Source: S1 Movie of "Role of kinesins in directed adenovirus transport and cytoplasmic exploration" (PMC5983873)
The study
The authors deplete kinesins, motors that move towards microtubule plus ends, by RNAi in human A549 lung epithelial cells, infect the cells with adenovirus 5 (Ad5), and test what these motors do to incoming virus particles. Dynein, the opposing motor, was already known to carry Ad5.

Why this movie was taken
It is the control (scrambled siRNA) for a companion movie of a Kif5B (kinesin-1) knockdown cell. The cell was treated with leptomycin B, a nuclear export inhibitor used to block virus binding to nuclear pores. White spots are Ad5 capsids labelled with Alexa-546. Single panel; each frame is a total-intensity projection of a z-stack through the cell. The drawn lines are the cell outline (outer) and nucleus (inner), located from bright-field images. The centrosome is not marked. One frame every 30 s; the printed clock (min:s) runs 00:00 to 59:30, and the caption gives 15 to 75 min post infection. Scale bar 10 µm.

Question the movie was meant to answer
How do the virus particles move and how does their distribution in the cell change, if at all, over this hour?

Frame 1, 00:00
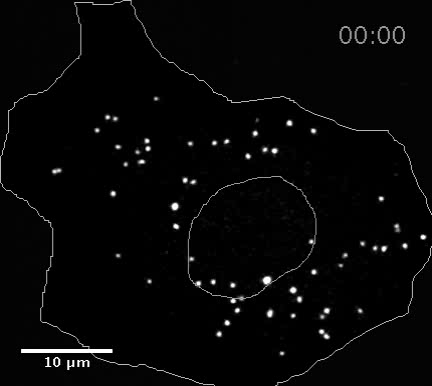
This A549 cell is at an early stage of infection, about 15 min after exposure to Ad5, and its capsids are still dispersed. Roughly fifty to sixty labelled particles lie singly or in small groups on several sides of the nucleus, some close to the cell edge, with no single dominant cluster. A few brighter spots probably hold several capsids close together. The few particles within the nuclear outline, mostly along one edge, may lie above or below the nucleus, since the z-stack is projected.

From other work, Ad5 enters by receptor-mediated endocytosis, has left the early endosome by about 15 min and recruits dynein through its hexon protein [PMC3185799]. Dynein walks towards microtubule minus ends, usually at the centrosome near the nucleus, while kinesins pull outward, so capsids often move back and forth. They normally go on to dock at nuclear pores. Leptomycin B blocks CRM1 and prevents that docking, so the nucleus should not act as a sink. It is not neutral for distribution, however: in treated U2OS cells capsids arrest at the microtubule-organizing centre [PMC8826800], so a focus beside the nucleus is one outcome to look for if inward transport prevails. The label cannot tell endosomal or surface-bound capsids from cytosolic ones.

With kinesin-1 intact, this control tests where the balance of motors takes the capsids over an hour. One frame cannot show which particles are moving.

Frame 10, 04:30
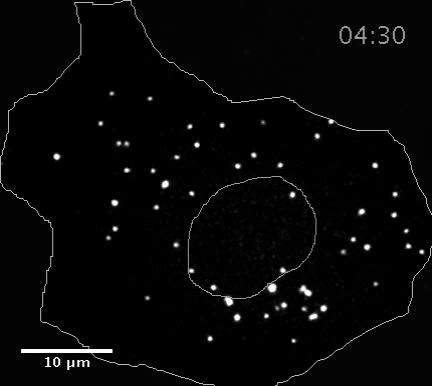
The capsids are being redistributed in the cytoplasm but not yet gathered: over 4.5 min many change position, while particles remain on all sides of the nucleus, including close to the cell edge. That fits transport in which inward runs by dynein are offset by outward pulls from kinesins, though diffusion or a moving endosome could explain some of the small steps. Mobility is uneven. The brightest particle, at the nuclear edge, shifts only about 1 µm, whereas other particles cannot be matched between frames. Motors can cover many micrometres in 30 s, so runs and reversals between frames are missed.

A capsid appears within the nuclear outline from 03:00 and, if it is one particle, moves about 3 µm between 04:00 and 04:30. It is probably travelling over or under the nucleus.

Several particles beside the nucleus, near the brightest one, now sit closer together and form a few brighter spots. This could be early gathering at a shared site, but chance overlap in projection is not excluded.

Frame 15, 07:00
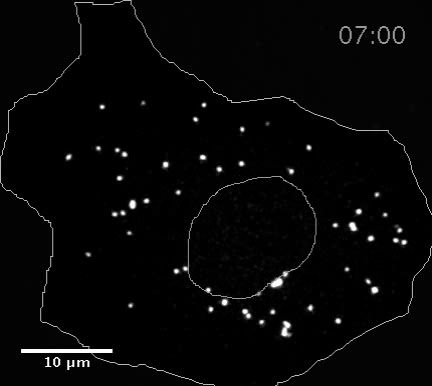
Transport remains bidirectional, with no net gathering yet. A bright capsid, or small group, on the left side of the nucleus barely moves until 05:00. It then shifts about 3.5 µm in one 30 s interval, ending farther from the nucleus, and nearly stalls. Another, apparently from the loose group beside the nucleus, moves several micrometres towards the periphery. Such jumps suit motor-driven runs; kinesin is a reasonable candidate for the outward ones, though without a visible centrosome direction along microtubules is inferred. Inward movement continues too: the leftmost particle creeps about 1.3 µm inward.

The loose group itself spreads and shifts away from the nucleus, weakening the earlier suggestion of gathering there. In contrast, the bright particle at the nuclear edge broadens from 06:00 and stays broad, probably as another capsid arrives alongside.

The capsid over the nucleus leaves its outline by 05:00, supporting passage above or below rather than stable docking.

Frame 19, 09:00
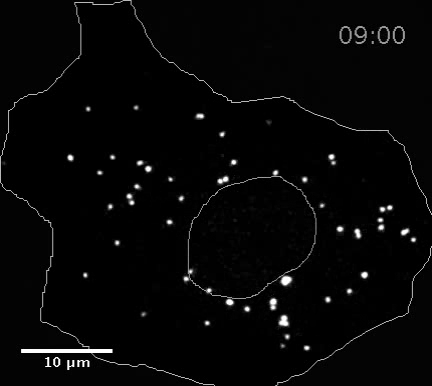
Motor-driven transport continues in both directions, and capsids meet and separate without net gathering. On the upper right, one capsid moves outward by about 4 µm over 1.5 min. Another appears at the cell edge at 08:00, probably carried there or bound at the surface, and seems to travel more than 5 µm inward. The two lie together by 09:00, although their match in the last step is uncertain.

Below the nucleus, the loose group opens into at least five separate particles at 08:00 and only partly regroups. Its capsids were therefore probably sharing a region, perhaps converging microtubules, and not stuck in a solid aggregate.

A capsid approaching the right side of the nucleus touches the outline at 08:00, then moves along it and slightly away, as expected if leptomycin B prevents stable docking.

The brightest particle at the nuclear edge did not stay broad, as its later shape suggested: it is compact at 07:30 and 08:00, then broadens again as its small neighbour becomes indistinguishable from it.

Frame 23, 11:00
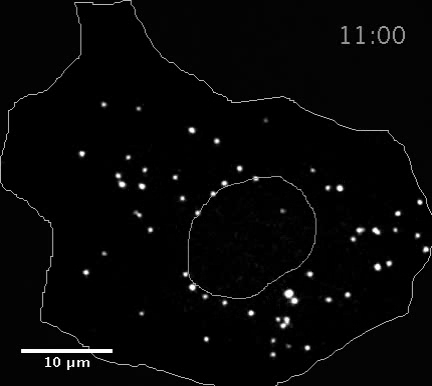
Bidirectional transport continues, and the capsids beside the nucleus exchange neighbours. The brightest particle and its small neighbour are resolved again by 09:30, so they had only been lying close together. The brightest then shifts about 1.4 µm away from the nucleus, mostly after 10:00, while a capsid from the loose group below comes alongside. Capsids seem to visit this region but not stay, perhaps because microtubule tracks converge there.

Above the nucleus, a touching pair separates by about 1 µm, then moves inward and merges into one spot, possibly on a shared track. Two capsids at the upper right also travel together, ending slightly nearer the nucleus. Others still lie at the right cell edge, so dispersal persists.

On the nucleus's right side, a capsid touches the outline at 10:00 but is off it by 10:30, again without stable docking. The faint spot over the nucleus at 11:00 may be this capsid after a roughly 4.5 µm run. Several peripheral particles barely move, so whole-cell drift cannot explain these runs.

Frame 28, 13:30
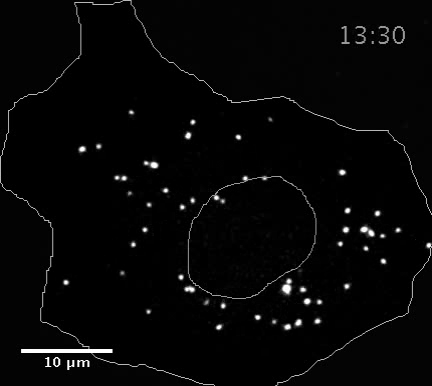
Capsids still move both ways, but at the right and lower margins inward movement begins to win. At 11:00 several lie close to the right edge; by 13:30 one remains there. Another reaches the edge beside it at 12:00, then travels about 3 µm inward by 13:30, as a switch from kinesin- to dynein-led movement would produce. The lowest capsids also now lie 2 to 3 µm farther inside. This is a local trend, not gathering at one site.

Outward transport stays active: between 12:00 and 12:30 a capsid just above the nucleus apparently runs about 4 µm outward, then nearly stalls, while one at lower left shifts about 2 µm outward.

The loose group below the nucleus opens into separate capsids again, so these contacts remain temporary. The spot over the nucleus persists until 12:00, then probably crosses about 5 µm to the upper-left side. Two capsids at the lower-left nuclear edge barely move; they may be stalled, and weak or residual docking cannot be excluded.

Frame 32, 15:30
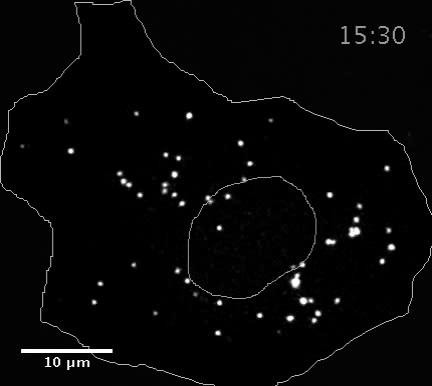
Transport remains bidirectional, but inward movement still leads at the right margin. The capsid at the cell edge ends about 4 µm inside by 15:30, although a second one beside it at 14:00 makes its identity uncertain. The group between this edge and the nucleus lies closer in, with several capsids packed together. Opposing movement persists: an upper-right capsid runs about 4 µm outward between 14:30 and 15:00, then slows. A capsid above the nucleus moves about 1.8 µm inward by 15:00, then partly back, as expected if dynein and kinesin compete on the same cargo.

The brightest particle shifts about 1.2 µm along the nuclear side with its small neighbour, perhaps on a shared track or cargo. A capsid appears over the nucleus at 15:30, probably from the upper-left nuclear edge about 3 µm away.

The lower-left pair separates along the nuclear outline, weakening the suggestion of stable docking. Capsids still surround the nucleus, so no single gathering site has emerged.

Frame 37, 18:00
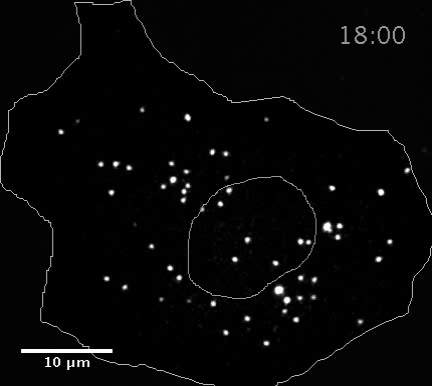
Inward transport from the right now carries capsids beyond the nuclear edge, while outward runs continue elsewhere. The packed right-hand group opens into at least four capsids at 16:00 to 16:30, then moves about 3 µm inward and partly regroups beside the nucleus. Ahead of it, two capsids cross the nuclear outline one after the other between 17:00 and 18:00, probably along shared tracks, and another enters from the lower-right edge.

About seven capsids now lie over or under the nucleus, against two at 15:30. With docking blocked, their mobility suggests passage or early gathering, perhaps towards a centrosome above or below it. One stays put until 16:00, runs nearly 5 µm by 16:30, then drifts partly back.

The brightest particle shifts about 2 µm along the nuclear edge, mostly after 17:00. Opposing movement remains: the upper-left group spreads 2 to 3 µm outward, and a capsid appears near the lower-right margin by 16:30. Dispersal therefore persists.

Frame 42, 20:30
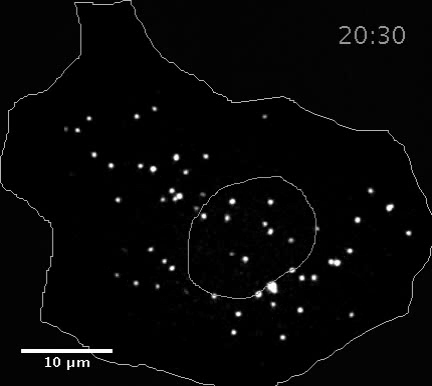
Bidirectional transport now undoes the inward gathering on the right: the group packed beside the nucleus opens by 18:30, and its members spread several micrometres outward and along the nuclear side. Those capsids had not been captured at a stable site. Two capsids farther right also shift about 2 µm outward.

One capsid nearby shows how quickly direction can reverse. If matched correctly, it moves nearly 3 µm outward by 19:00, then about 10 µm inward in 1.5 min, crossing the nuclear outline. Alternating kinesin and dynein dominance would explain this.

Inward transport persists elsewhere: the capsid at the upper-right margin travels about 4.5 µm inward, and a bright one above the nucleus creeps until 19:30, then moves over 3 µm closer within a minute.

Seven to nine capsids lie over or under the nucleus throughout, without clear accumulation. The brightest particle broadens at the nuclear edge as neighbours meet it, probably transient contact.

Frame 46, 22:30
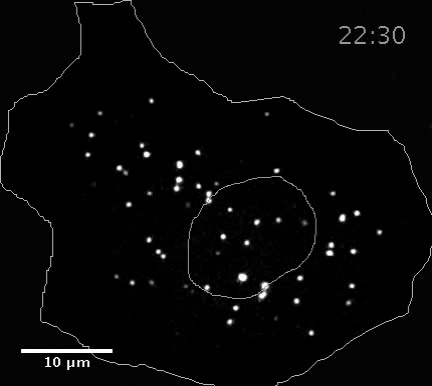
Inward movement leads again at the right margin, while outward runs and local exchange keep the capsids dispersed. The outermost capsid there ends about 3 µm farther inside, and another pauses before running about 3 µm inward between 21:00 and 21:30, then stalls. A bright one travels roughly 5 µm inward, although its close encounter with another at 21:00 makes its identity less certain.

Two capsids beside the lower-right nuclear edge show that motor balance is probably set on each particle: one hardly moves, while its neighbour runs nearly 5 µm outward by 22:00.

The brightest particle moves about 3 µm over or under the nucleus by 21:30, then nearly stalls. It becomes compact as its neighbours stay behind at the edge, supporting transient contact and arguing against lasting docking there. Another capsid leaves the nuclear outline at the top by 22:30. About nine lie within the outline at both ends of the interval, so exchange has not become accumulation.

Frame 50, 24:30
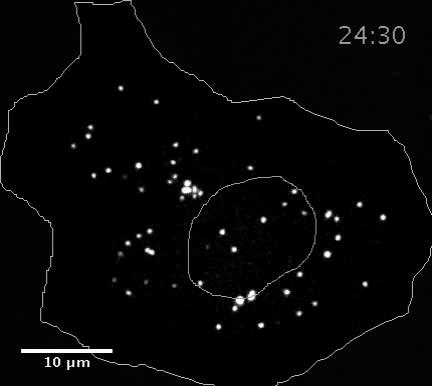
Capsids gather at one side of the nucleus: by 24:30 about eight, some too close to separate, lie within roughly 2 µm just outside its upper-left edge. Two meet there at 23:00, a small group forms by 23:30, and more arrive from the upper-left cytoplasm. Dynein-led movement along converging microtubules would produce this, so the site is a candidate for the unmarked centrosome. However, the lower group also packed and then opened, so persistence is the test.

Opposing transport continues. An upper-left capsid runs about 4 µm outward between 23:00 and 24:00, then stalls. The outermost right-hand capsid apparently moves about 2.5 µm outward by 23:00, pauses, then returns about 2 µm by 24:00, as expected if motor dominance switches.

The brightest particle did not remain stalled over the nucleus: it returns about 2.5 µm to the lower edge, fastest in the last step, and rejoins its neighbours. Capsids within the nuclear outline do not accumulate.

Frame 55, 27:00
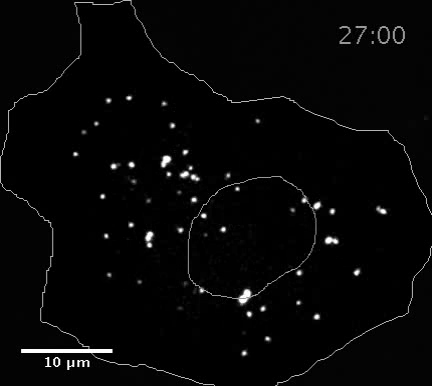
The tight upper-left gathering fails its persistence test. It holds at 25:00, then by 25:30 splits into a bright cluster about 2 µm farther out and a closer pair, and its capsids string out into a looser band 4 to 5 µm long. They were probably held by a shifting balance of motors, not captured at one site.

Yet this sector still attracts traffic. Over the nucleus, one capsid travels about 5 µm towards it, mostly after 26:00, and two others shift the same way in steps of about 2 µm or less. Dynein and converging tracks could explain this, so a centrosome nearby remains possible but is not shown.

At the right margin, two capsids meet by 25:00, move outward together by about 2.5 µm until 26:30, then partly return, perhaps sharing a track or cargo. The lowest capsid ends about 4 µm farther out. The brightest particle and a neighbour stay at the lower nuclear edge, and a capsid at the lower-right edge hardly moves; stalling or residual docking could explain either.

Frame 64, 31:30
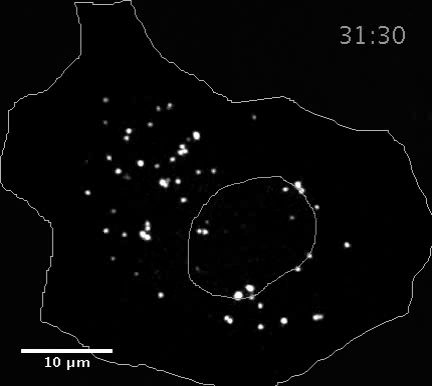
Inward transport now clears much of the right-hand cytoplasm. About seven capsids lie clearly outside the nucleus on that side at 27:00; by 31:30 only one does, while others lie along the nuclear outline. The outer pair separates by 28:00, and one member probably reaches the nuclear edge. Another capsid apparently first moves about 3 µm outward, then nearly 4 µm inward between 29:00 and 30:00, so motor dominance still switches.

The nuclear edge is not the end of the route. Two capsids arrive there together by 28:30, then part; one stays near the edge while its brighter partner apparently crosses over or under the nucleus and back out below. Another probably crosses towards the upper left by 30:00. There, several capsids bunch at 29:00 and loosen again, within a broad cloud some micrometres from the nucleus. Dynein could be biasing traffic towards this side, but no stable focus has formed.

The brightest particle and neighbour remain at the lower nuclear edge, so local stalling or residual docking is still possible.

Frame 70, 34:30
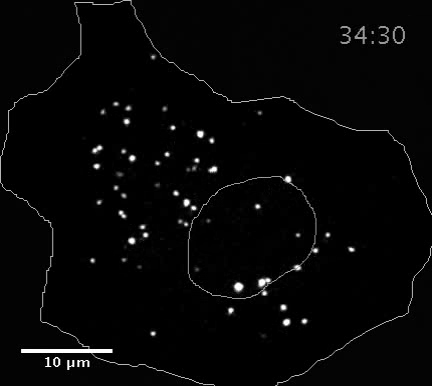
Most capsids now occupy the cytoplasm to the upper left of the nucleus, about two thirds of those visible, but they stay spread out. Transport has shifted them to one side of the cell without focusing them. One transfer is caught directly: one of a pair at the upper-right nuclear edge lies above the nucleus by 32:00 and, if matched correctly, is in the upper-left sector by 32:30, a run of about 10 µm within a minute. Which motor drives it cannot be told.

Motor balance still switches within this sector. At 33:30 three capsids lie together just inside the left nuclear outline. The brightest had apparently run in about 3 µm, and by 34:30 all are probably back outside. A group farther left holds until 33:30, then loosens.

Outward transport reaches the periphery: a capsid runs about 3 µm to the upper cell edge between 33:30 and 34:30, and another at lower left creeps about 4 µm outward by 34:00. Kinesins could power both. Meanwhile, a capsid from the upper-right nuclear edge probably travels 4 µm over or under the nucleus by 33:00, then stalls.

The brightest particle barely moves, but its bright neighbour separates into dimmer spots at 34:00 and partly regroups, so it was probably several capsids in temporary contact.

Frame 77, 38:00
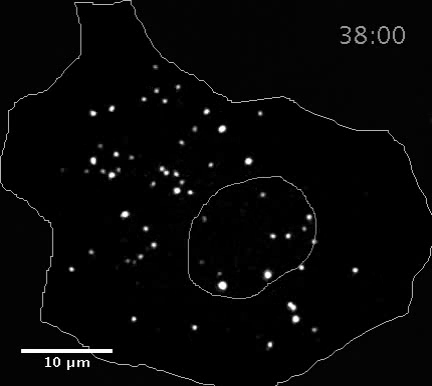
The one-sided distribution persists, but within it the motors spread capsids outward and draw others together. About two thirds still lie to the upper left. From 36:00 several move towards the upper cell edge, and five lie near it by 38:00, so kinesins probably still oppose dynein effectively. Closer to the nucleus, six to eight form a loose band from 37:00, some micrometres outside its upper-left edge. Earlier groups here dispersed, so this is not yet a stable focus.

A bright capsid at the upper-right nuclear edge moves off and apparently returns by 37:00, then probably runs over 5 µm towards the upper left within 30 s and nearly stalls. Below the nucleus, another travels about 5 µm outward by 37:30, then turns partly back.

On the right, capsids over or under the nucleus increase from two to five, probably continuing inward traffic. The brightest particle creeps about 1.5 µm along the lower edge, away from its bright neighbour, further weakening stable docking there.

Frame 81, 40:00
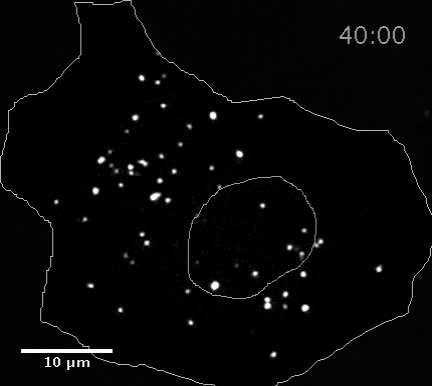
Capsids still exchange by bidirectional transport in the upper-left cytoplasm, and the loose band beside the nucleus dissolves again. At 39:00 four capsids line up in a short string ending little more than 1 µm from the nuclear outline, probably on a shared track. By 40:00 the nearest bright capsids lie about 3 µm out, while the more peripheral group has shifted slightly inward, so the two populations merge into a broad cloud. Opposing motors could produce this without capture at a site. Several capsids also stay near the upper cell edge, and one reaches it by 39:00.

The brightest particle's bright neighbour splits at 38:30. One part remains over or under the nucleus, while the other probably joins the lower-right capsids by 39:00, supporting temporary grouping rather than firm docking.

On the right, one capsid moves about 3.5 µm outward by 39:30, then partly turns aside. Another appears about 2.5 µm outside the nuclear edge at 39:00 but is gone by 39:30, perhaps having returned there.

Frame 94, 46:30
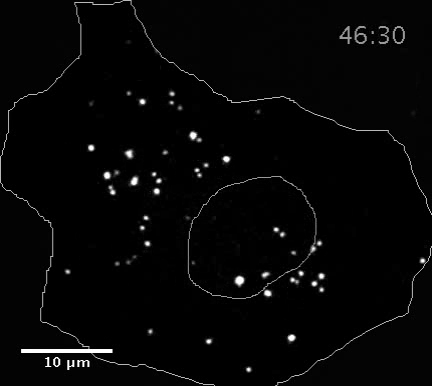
Capsids reach the nuclear border and both margins but are not held near the nucleus, so transport keeps redistributing them without a stable focus. Two bright capsids above the nucleus show this best. One comes within about 1 µm of its outline by 42:00 and the other moves about 4 µm inward by 43:00, yet both later move off, the second by over 4 µm towards the upper left. Changing dominance of dynein and kinesins could explain this.

At the right edge, a capsid appears by 44:30, probably after an outward run of over 4 µm, and remains there. A bright one below the nucleus moves about 3.5 µm outward. At the upper margin, capsids enter the narrow extension by 41:00 to 43:00, but nearly all have left by 46:30, probably carried inward.

Over the nucleus, a bright spot shifts nearly 3 µm by 44:30, then resolves into two, presumably a temporary pair. The brightest particle creeps until 45:30, then moves about 2 µm, again arguing against firm docking. A left-hand pair hardly moves, excluding whole-cell drift.

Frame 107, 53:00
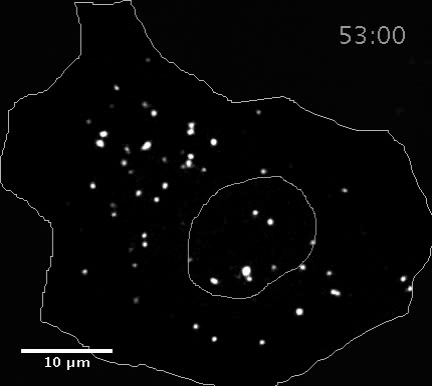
Bidirectional transport keeps the capsids spread: about 60% still lie to the left and upper left of the nucleus, but no stable focus forms there. They line up in an arc at 47:30 and in a row nearly 9 µm long by 52:00, then break into small groups by 53:00. Shared microtubule tracks could explain this better than capture at one site.

On the right, capsids beside the nucleus spread outward again, so the clearing at 31:30 was not lasting. One capsid lies at or near the right edge for most frames until 50:30, none is there at 51:00 and 51:30, and one lies there again at 52:00, perhaps the same one returning. A second probably runs nearly 8 µm out to this edge between 52:00 and 53:00, caught midway at 52:30, so two lie there by 53:00. A dimmer particle farther up hops up to 3 µm in changing directions from 49:30 without net progress, which looks more like confined movement than a directed run.

Inward and through traffic continues: a bright capsid below the nucleus ends about 2 µm closer to it, and another probably crosses 6 µm over or under the nucleus, leaving its upper edge by 53:00. The brightest particle shifts about 2 µm by 50:00 and then hardly moves, while a neighbour at the nuclear edge apparently runs 4 µm along it in the last minute, again without firm docking.

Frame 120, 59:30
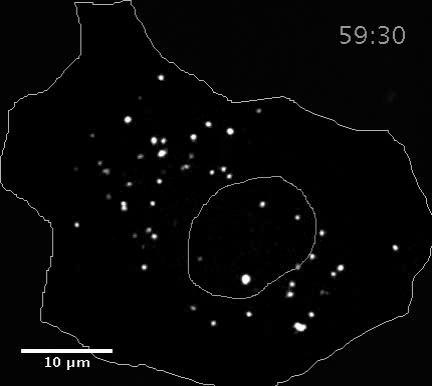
Bidirectional transport persists to the end, with inward movement again leading on the right. Several capsids lie far out there until 56:00; by 57:30 many line the lower-right nuclear edge, but they spread again by 58:30, and only one remains near the right margin. Below the nucleus, a bright capsid apparently runs about 5 µm outward by 56:00, then returns about 3 µm. At the upper margin, two arrive by 57:30 and are gone by 59:30.

A capsid at the lower-left nuclear edge pauses from 54:00 to 57:00, then leaves by 57:30. The brightest particle stays within about 1 µm; stalling, residual docking or an endosome could hold it.

Over the hour, the share of capsids to the left and upper left of the nucleus rose from about 40% to about 60%, without focusing. Groups formed and dissolved, so dynein's inward pull is probably balanced by kinesins. This cell cannot show which kinesin; the Kif5B knockdown tests kinesin-1. With the centrosome unmarked, centrosomal accumulation cannot be judged directly.

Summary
Ad5 capsids start dispersed on several sides of the nucleus (00:00) and are redistributed by intermittent, bidirectional transport. From other work, dynein binds the capsid and pulls it inward; kinesins probably oppose it. The movie fits this: capsids creep or stall, most shifting little more than 0.5 µm in 30 s, then run several micrometres in one interval and sometimes reverse. Inward transport leads at first: the median distance from the nuclear outline falls from about 5.5 µm to just over 3 µm by about 20:00. It does not hold; the distance is back near 5.5 to 6 µm from about 36:00 to the end. On the right, capsids gather near the nucleus by 18:00, spread by 20:30 and largely clear outward regions by 31:30, but some reach the edge again from 44:30. A tight group at the upper-left nuclear edge (24:30) breaks up by 25:30, and later bands and rows there also dissolve. Capsids in the left and upper-left cytoplasm nevertheless rise from roughly 40% at the start to about two thirds by 34:30, ending near 60% at 59:30. Capsids over or under the nucleus increase from about two near 10:00 to about nine by 21:00, then stay near that level as individuals come and go, without further accumulation. That is consistent with leptomycin B blocking docking, though projection hides depth.

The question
The movie answers it partly. Movement is clearly bidirectional and discontinuous: 19:00 to 20:30 shows a probable reversal and long inward run, and 52:00 to 53:00 a probable run to the cell edge. The distribution moves inward and then out again and shifts towards the left and upper left, but capsids remain broadly spread, as 00:00, 38:00 and 59:30 show. Groups at 24:30, 37:00 and 52:00 do not last. In other leptomycin-treated cells capsids arrest at the microtubule-organizing centre [PMC8826800]; no such lasting focus is seen here. The 30 s interval makes many identities uncertain and hides short runs. Dynein and kinesin are inferred from movement, centrosomal accumulation cannot be judged, and one control cell cannot establish kinesin-1's role. In the single companion Kif5B knockdown cell, capsids are somewhat more concentrated (the densest 5 µm-radius area holds about 30% through much of that movie, against about 25% here), which is only suggestive without more cells.

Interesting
1. Capsids favour one side of the nucleus from about 31:30. An off-centre centrosome or uneven microtubule array could bias transport there. The asymmetry is clear, its cause uncertain. Labelling microtubules and pericentrin, and adding nocodazole, in many cells would test this.

2. Neighbouring capsids sometimes shift together, as on the right by 18:00. Across the movie, capsids 1 to 3 µm apart that both move share direction weakly (mean cosine about 0.1 to 0.2), while those more than 5 µm apart do not. They may share tracks, ride one endosome, or respond to a local signal that changes motor activity. I am moderately sure of a weak local coupling, given uncertain identities, but not of its cause. Imaging at several frames per second with labelled microtubules and endosomes, then correlating neighbours' velocities, would help.

3. A very bright particle stays near the lower nuclear edge throughout, wandering along it over a range of about 9 µm, mostly in short steps. It may be several capsids in an unruptured endosome, or a poorly motile aggregate. Its long residence is fairly secure despite possible identity swaps; its nature is a guess. Endosome and membrane-rupture markers, such as galectin-3, with correlative electron microscopy could distinguish these.

